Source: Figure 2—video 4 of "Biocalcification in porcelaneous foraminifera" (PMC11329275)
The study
The authors ask how miliolid foraminifera make their porcelain-like calcite shells, and whether shell crystals form inside vesicles or elsewhere. They combine live confocal and multiphoton imaging with electron microscopy of fixed specimens.

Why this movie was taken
It is part of the live imaging of the cell interior in cultured Pseudolachlanella eburnea; individuals undergoing chamber formation were selected for imaging. One living specimen is shown in a single panel, with colours over a grey image that looks like transmitted light. Red: autofluorescence (excited at 405 nm) that the authors assign to carbonate pools (Mg-rich amorphous calcium carbonate); they say an organic source is not excluded. Green: chlorophyll autofluorescence of algae. Blue-violet: LysoGlow84, a pH-sensitive dye marking acidic vesicles. Lilac/magenta: overlap of red and blue-violet. The caption gives 37 images over 555 s (about 15 s apart); the file has more frames than this, and no clock is visible. Video 3 has the same caption. Scale bar 50 µm.

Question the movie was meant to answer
Where are the three signals inside the living cell, and how do their positions relate to one another over time?

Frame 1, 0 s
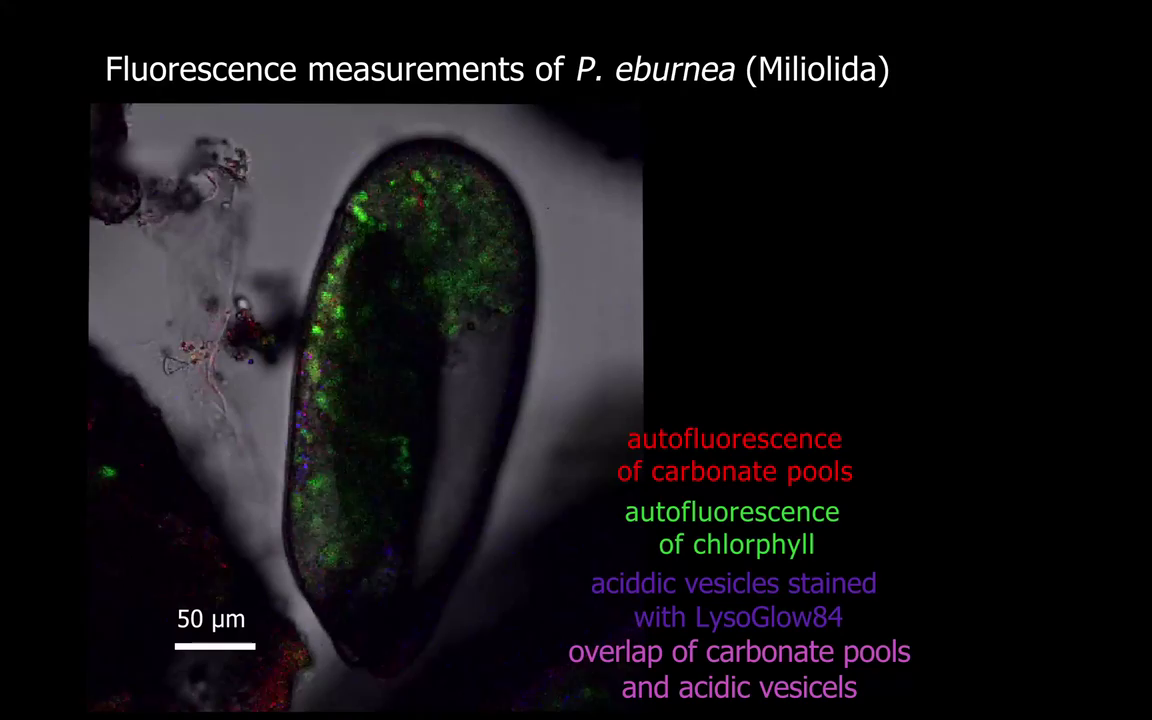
This is a single giant cell living in a calcite shell about a third of a millimetre long. Miliolids such as *Pseudolachlanella* add elongate chambers about half a turn at a time, with cytoplasm streaming through them and leaving by the aperture as fine pseudopodia that gather food and help build new chambers. In the authors' view, vesicles carry seawater-derived carbonate through this cytoplasm. The movie tests whether the carbonate-assigned autofluorescence travels with acidic vesicles, with algae or separately.

The cytoplasm now fills the rounded end and the chamber along the flank facing the outside strand, while much of the opposite chamber looks clear and largely empty of cytoplasm. Chlorophyll dominates the filled regions as clumps several micrometres across, probably ingested or retained algae. LysoGlow84-positive vesicles are more local, lining the outer side of the filled flank at mid-length, with fainter ones near the narrow end. Carbonate-assigned spots are small and scattered among them, and a few overlap acidic vesicles. The dark core is probably older chambers and stacked shell walls blocking light, so missing signal there doesn't mean missing vesicles.

The strand and particles outside also carry the carbonate-assigned signal; they may be pseudopodia with attached material or debris. No new chamber is recognisable, and one frame cannot show transport.

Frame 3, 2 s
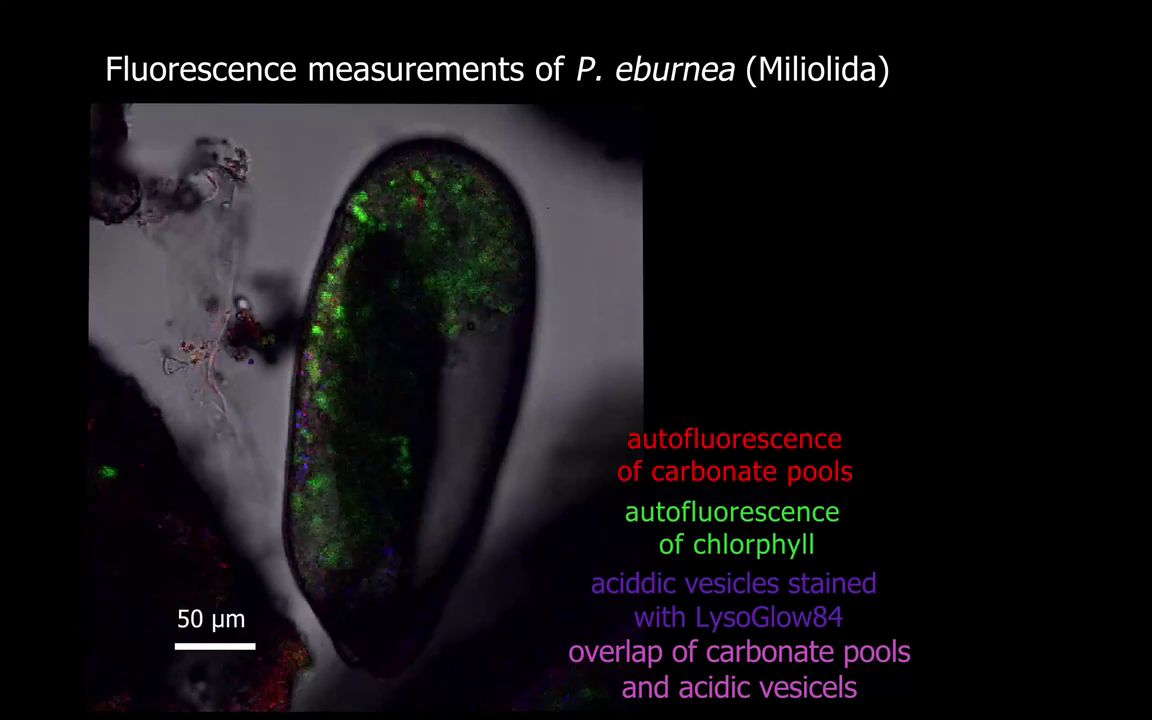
The cell shows no visible change over this interval. The algal clumps, the LysoGlow84-positive vesicles along the outer flank and the scattered carbonate-assigned spots all hold their positions, and so do the few places where carbonate and acidic signals overlap.

This stillness shouldn't be read as halted cytoplasm. In other foraminifera, organelles and particles move at around micrometres per second in the pseudopodia, though often more slowly inside the shell. Here the images were taken about 15 s apart and the file holds more frames than images, so these frames are probably one exposure shown repeatedly. They therefore can't tell whether vesicles are being carried or are parked against the chamber wall, nor whether the overlapping signals belong to single vesicles or to neighbours. The useful test will be whether overlapping spots move together once a new image appears.

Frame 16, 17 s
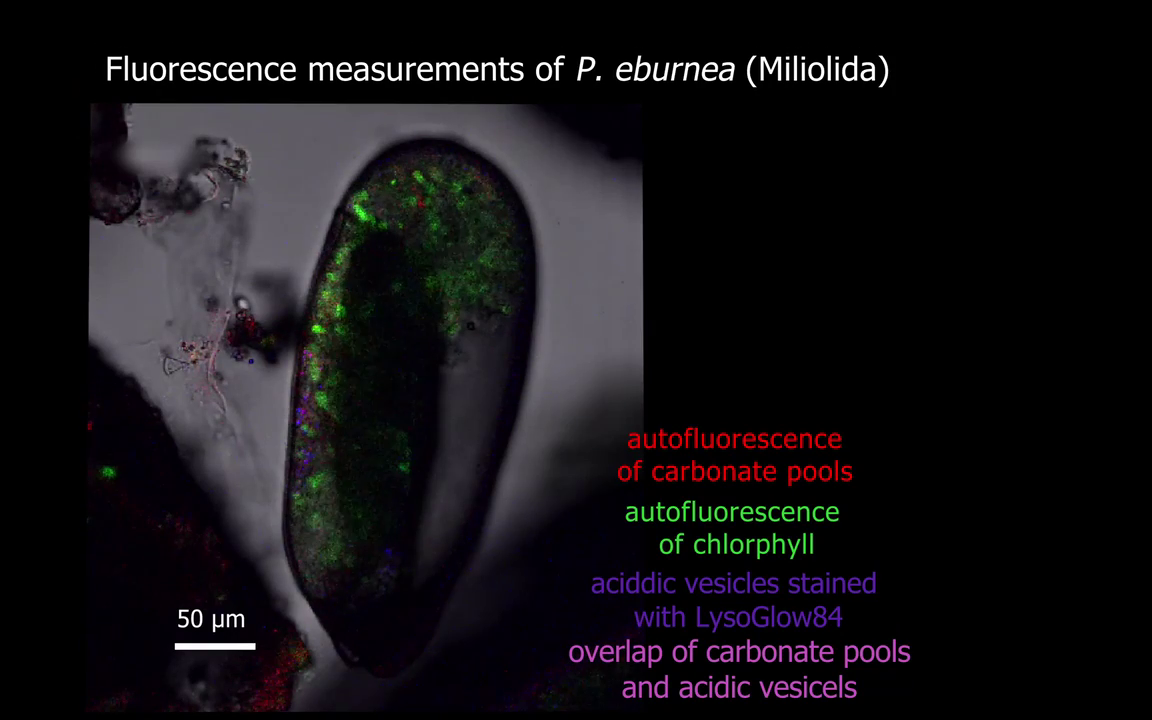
The cytoplasm is almost at rest while the signals within its vesicles change. Algal clumps in the rounded end and along the filled flank hold their places to about a micrometre, and a small granular lobe beside the dark core, bulging into the clear chamber, neither grows nor retracts. The LysoGlow84-positive vesicles along the outer flank also stay within a micrometre or so of their sites, so many can be matched from image to image, and carbonate-assigned signal at those sites rises by about half. Carbonate-bearing vesicles are probably docking with acidic ones from just outside this plane, or vesicles are gaining carbonate; long-distance delivery along the flank is not seen.

The algal cluster within the dark core dims and breaks up, more likely by moving out of focus than by chlorophyll loss, which should be slower. A carbonate-assigned streak in the rounded end stays put without obvious LysoGlow84, so not all of this signal lies in strongly acidic vesicles.

Three image changes occur in 17 s where the stated interval allows about one, so the labels do not follow acquisition time and speeds read from them are unreliable.

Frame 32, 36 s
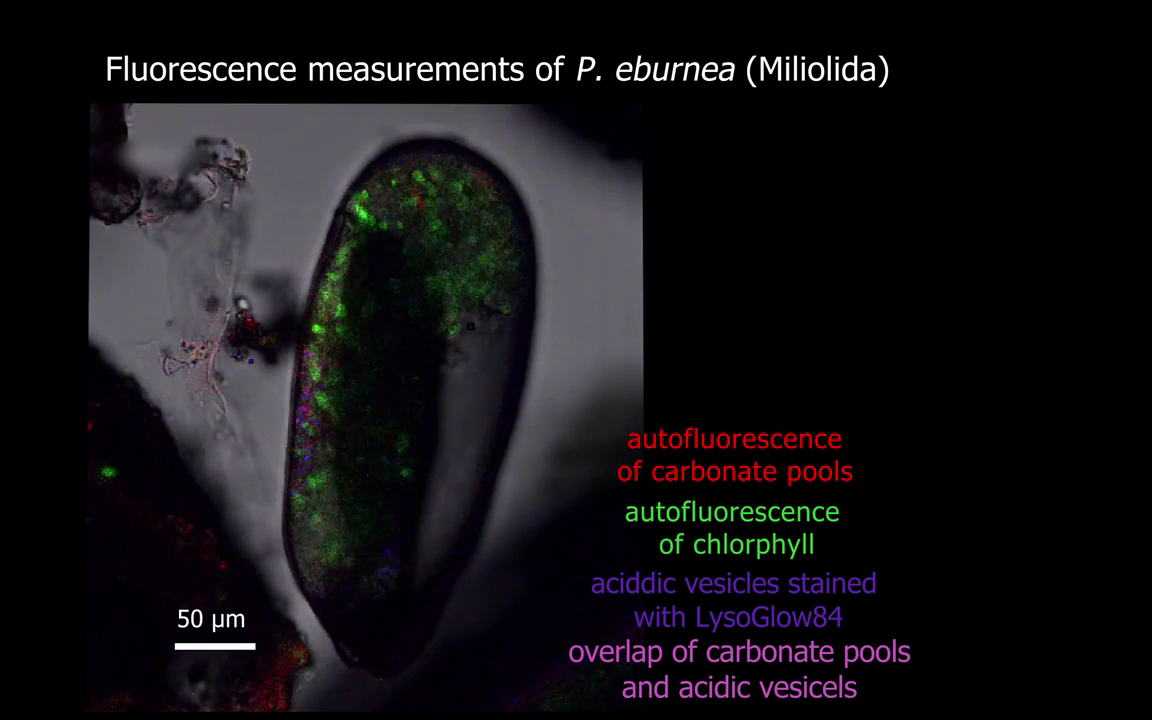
The cell keeps its contents in place while carbonate-assigned signal keeps building along the outer flank. At mid-length it coincides with LysoGlow84 in more spots than before, yet the acidic zone has not spread and its vesicles stay within about a micrometre of their earlier sites. The overlap therefore grows at standing vesicles; they may be docking with carbonate-bearing neighbours, taking carbonate up, or being joined by vesicles from just above or below. Fusion is not visible, and crowding within the optical section could still mimic a shared compartment. Because low pH favours carbonate dissolution, any true shared compartment would raise the question of how its carbonate stays stable.

The algal clumps in the rounded end and flank hold position, with only small, faint changes among those in the dark core, so there is no bulk streaming now. The cytoplasmic edge facing the clear chamber, including its granular lobe, also stays put. The carbonate-assigned streak in the rounded end persists without clear LysoGlow84, again arguing that this signal need not accompany acidity.

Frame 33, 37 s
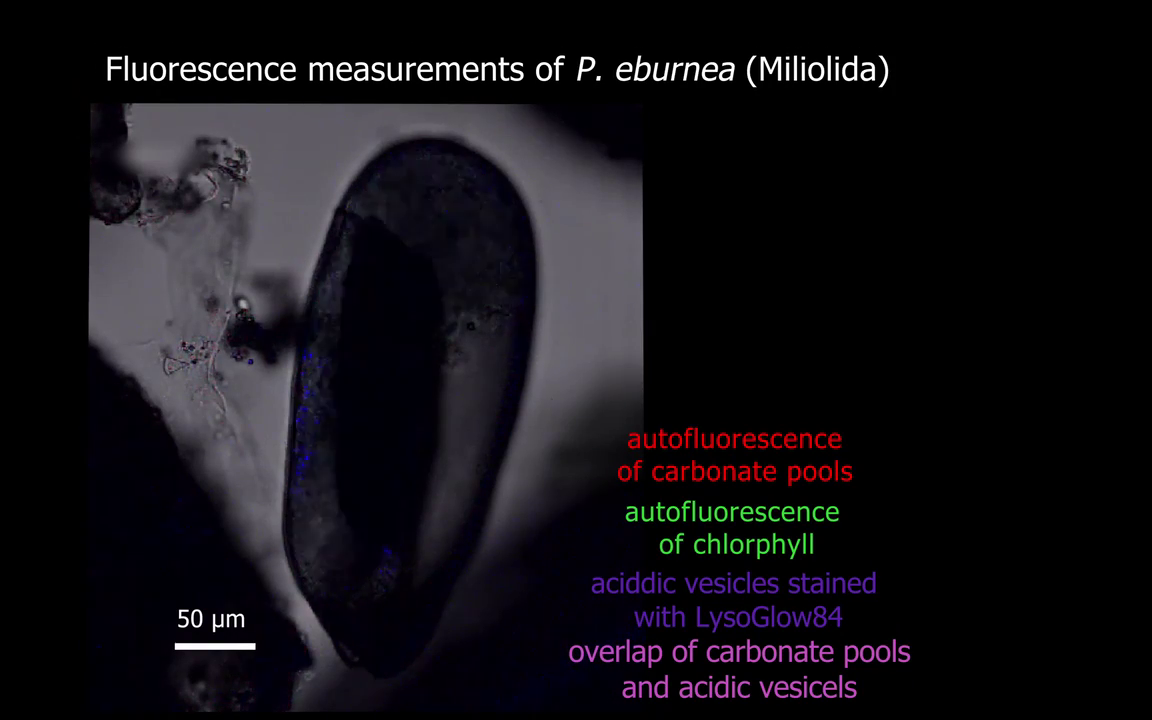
The cell has not lost its algae or carbonate. Chlorophyll and the carbonate-assigned signal vanish together, inside the shell and in the material outside it, while the cytoplasmic edge facing the clear chamber stays put. That points to the movie now showing LysoGlow84 alone over the transmitted-light image.

Seen alone, the acidic vesicles are clearly regional: small spots a micrometre or two across line the outer flank at mid-length, with a fainter group near the narrow end. Several of these spots lie where overlap appeared before, so that overlap did include LysoGlow84 signal, though this doesn't show that acid and carbonate share a vesicle. The alga-rich rounded end has almost none. Most algae there are therefore probably not in strongly acidic digestive vacuoles, unless dye access or detection is poor. The flank vesicles could be lysosome-like or endocytic; their pH-dependent staining doesn't distinguish these. The switch may also jump in acquisition time, so small shifts shouldn't be read as transport.

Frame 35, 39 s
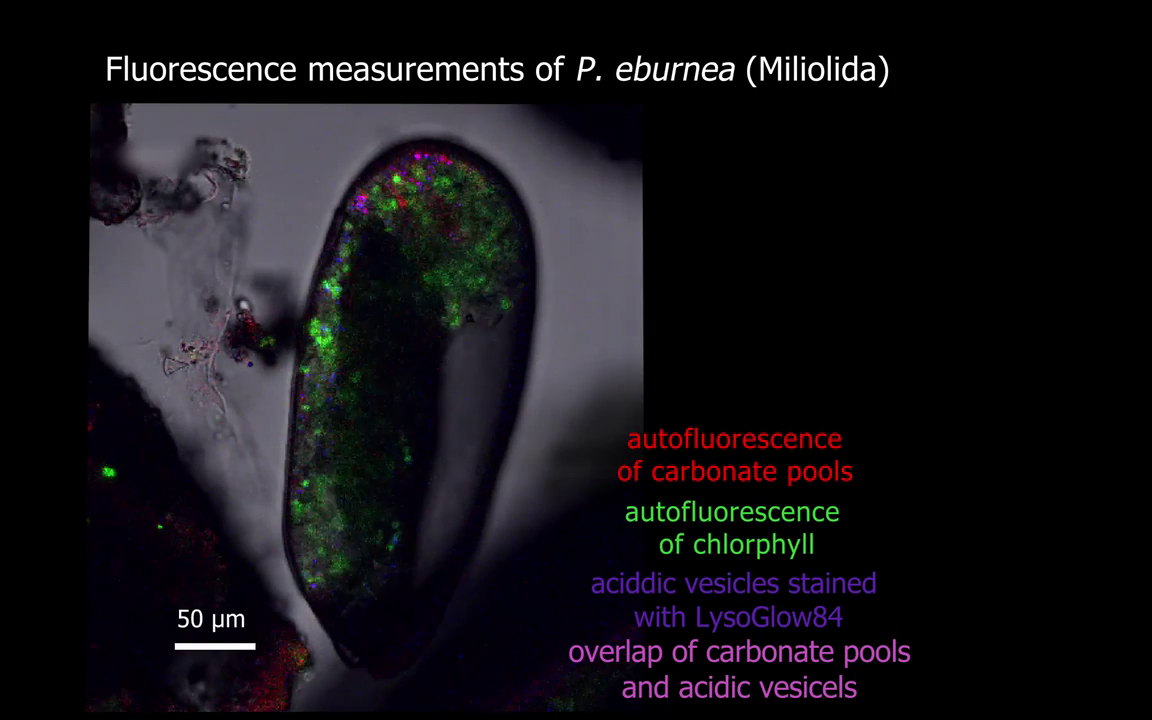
The cell is abruptly shown in a different state. Carbonate-assigned and acidic signals now coincide in a cluster at the shoulder, where the rounded end meets the filled flank, and in a row of spots just inside the shell rim. LysoGlow84 along the flank is sparser, and the small granular lobe that bulged into the clear chamber beside the core is gone. Moving vesicles from mid-flank to the shoulder would cover over 100 µm, and neither that nor a complete retraction of the lobe is plausible in two seconds. The shell and the debris outside stay in place and equally sharp, so a jump in acquisition time is likelier than a change of focus.

The earlier statement that the rounded end has almost no acidic vesicles now holds only for that view, though most algal clumps there still lack obvious LysoGlow84. Overlap near the shell wall could reflect carbonate-bearing acidic vesicles or tightly packed neighbours. A diffuse carbonate-assigned patch has appeared deeper in the rounded end, mostly without acidity, and the carbonate-assigned streak lies about 10 µm nearer the shoulder than before, so it is not fixed to the shell. The two signals only partly coincide.

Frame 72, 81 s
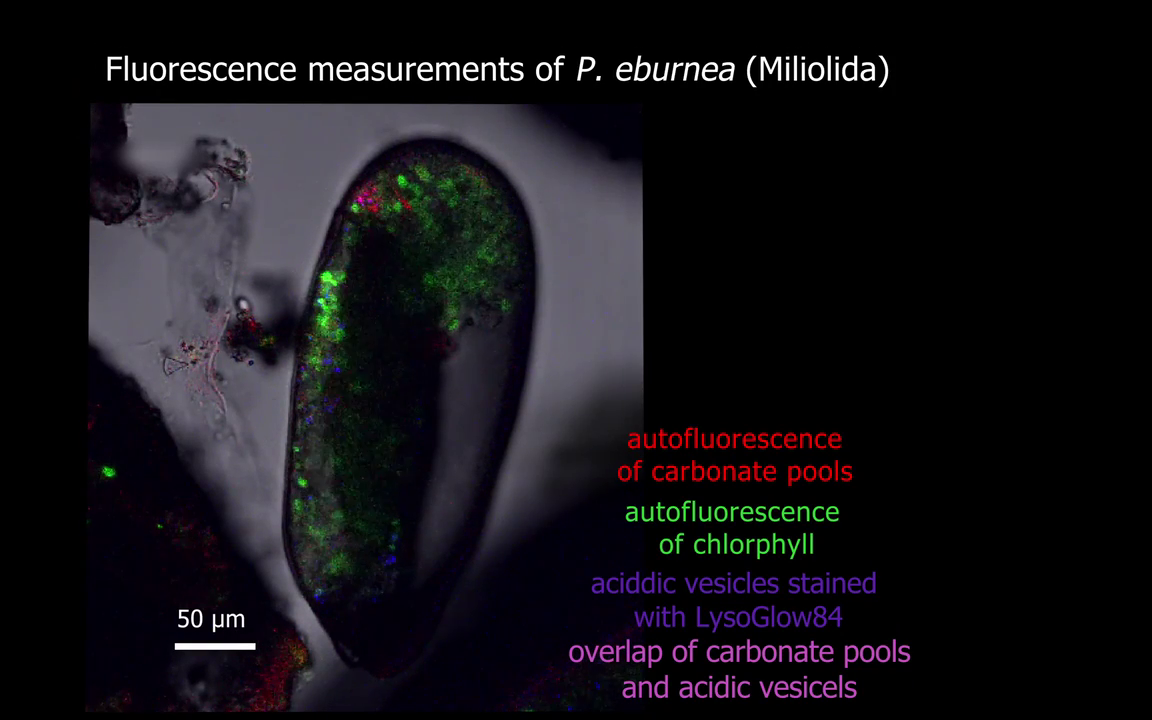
The flank cytoplasm flows toward the rounded end. The algal train on the upper flank moves about 26–31 µm as it packs together, and LysoGlow84-positive vesicles travel the same way. At the caption's 15 s per image that is about 0.3 µm/s, plausible for cytoskeleton-driven transport in crowded cytoplasm. A few smaller clumps run ahead toward the shoulder and leave the plane, so a gap opens there, while the mid-flank behind the train clears.

The cell also pushes a small lobe into the clear chamber beside the core. None is there at 39 s; by 61 s it bulges about 12 µm, dark in transmitted light and carrying faint carbonate-assigned signal. The rest of the edge barely moves. The lobe is probably cytoplasm, and it shows no shell of its own.

Carbonate pools change separately. The overlapping row inside the rim and the diffuse patch deep in the rounded end both drop out by 47 s, too abruptly to trace as transport or dissolution. The shoulder cluster instead enlarges by about half, while the share of it overlapping LysoGlow84 falls from about three quarters to a little over half. Acidic vesicles may be leaving it or losing acidity. The nearby streak persists without obvious acidity.

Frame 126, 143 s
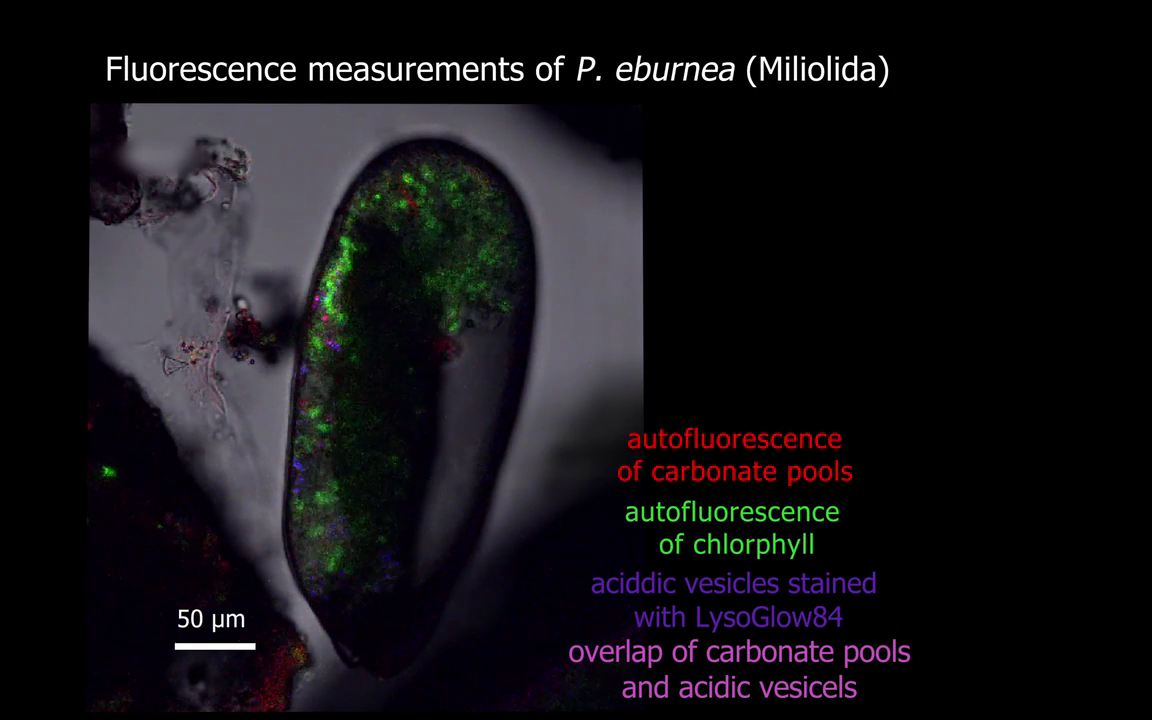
The flank cytoplasm keeps flowing toward the rounded end but slows. The algal train stretches along the core and its leading edge advances by roughly 20 µm, partly refilling the gap below the shoulder. From about 95 s, clumps farther down the flank set off in the same direction, also by about 20 µm. LysoGlow84-positive vesicles beside the train travel some 15 µm with it, so algae and acidic vesicles share one moving stretch of cytoplasm. This favours cytoskeleton-driven flow within the chamber, running in pulses along its length. Algae in the rounded end shift only a few micrometres.

The shoulder's carbonate-rich cluster persists until about 123 s, then is gone at the next image, 130 s. The nearby streak stays bright, arguing against general bleaching, and the debris outside keeps its sharpness, so a stage or focus jump is unlikely. The cluster moved quickly out of the plane, dispersed or dissolved. Overlapping carbonate and LysoGlow84 spots become clearer beside the upper-flank algae, but no visible path links them to the lost cluster.

The lobe beside the clear chamber holds its size and gains carbonate-assigned signal slowly, consistent with material collecting there. No new shell is evident.

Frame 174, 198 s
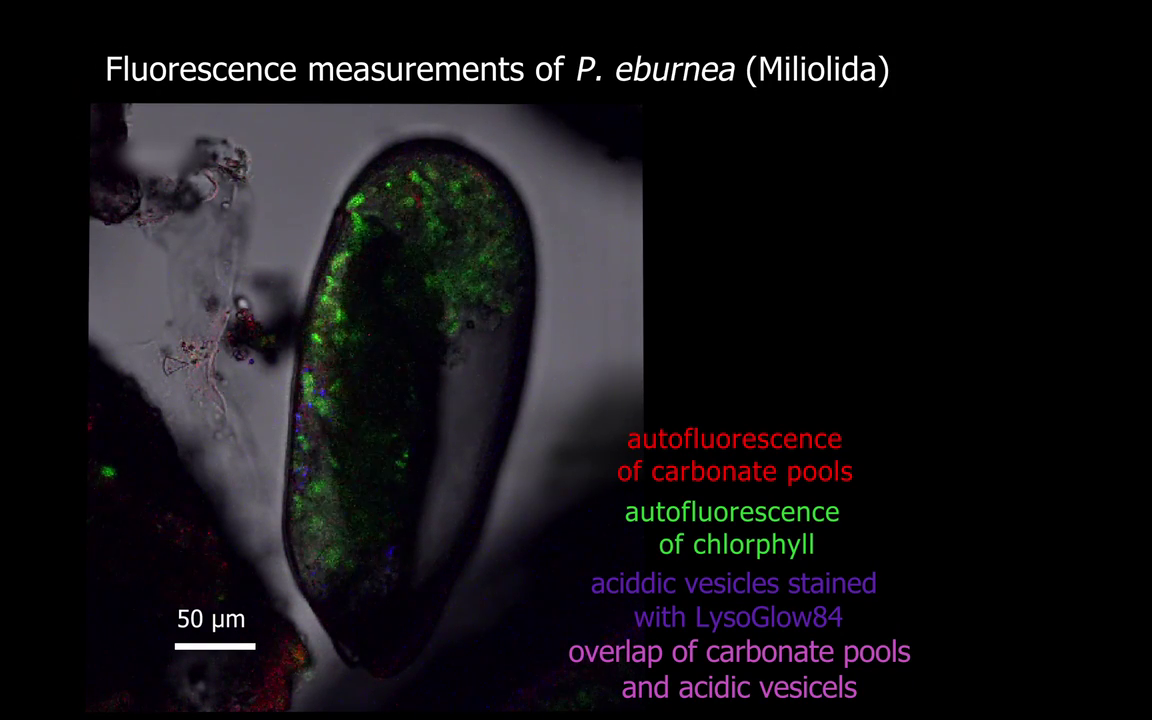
The flank cytoplasm keeps flowing toward the rounded end, more slowly, and now joins the two algal populations. The train beside the core reaches the shoulder by about 171 s, closing the gap, and clumps at mid-flank follow by roughly 12–15 µm. Two overlapping spots beside the upper-flank algae move 6–7 µm the same way, with carbonate-assigned and LysoGlow84 signals travelling together and, in the clearest one, brightening and dimming together. That favours a shared compartment or attached vesicles over chance crossing, though spillover between two channels with similar emission is not excluded.

Between 178 and 185 s the cell loses these overlapping spots and the carbonate-assigned signal of the lobe beside the clear chamber in the same image step. The lobe itself does not leave: its dense, rounded body becomes loose and granular and reaches about 5 µm farther into the chamber. Algae stay continuous, overlap at mid-flank remains and debris outside the shell stays equally sharp, so a focus change is a poor explanation. The lobe has probably opened up or dispersed its fluorescent contents; dissolution is possible. Whether the flank loss, some 70 µm away, has the same cause is unknown.

The rounded-end streak persists, though dimmer.

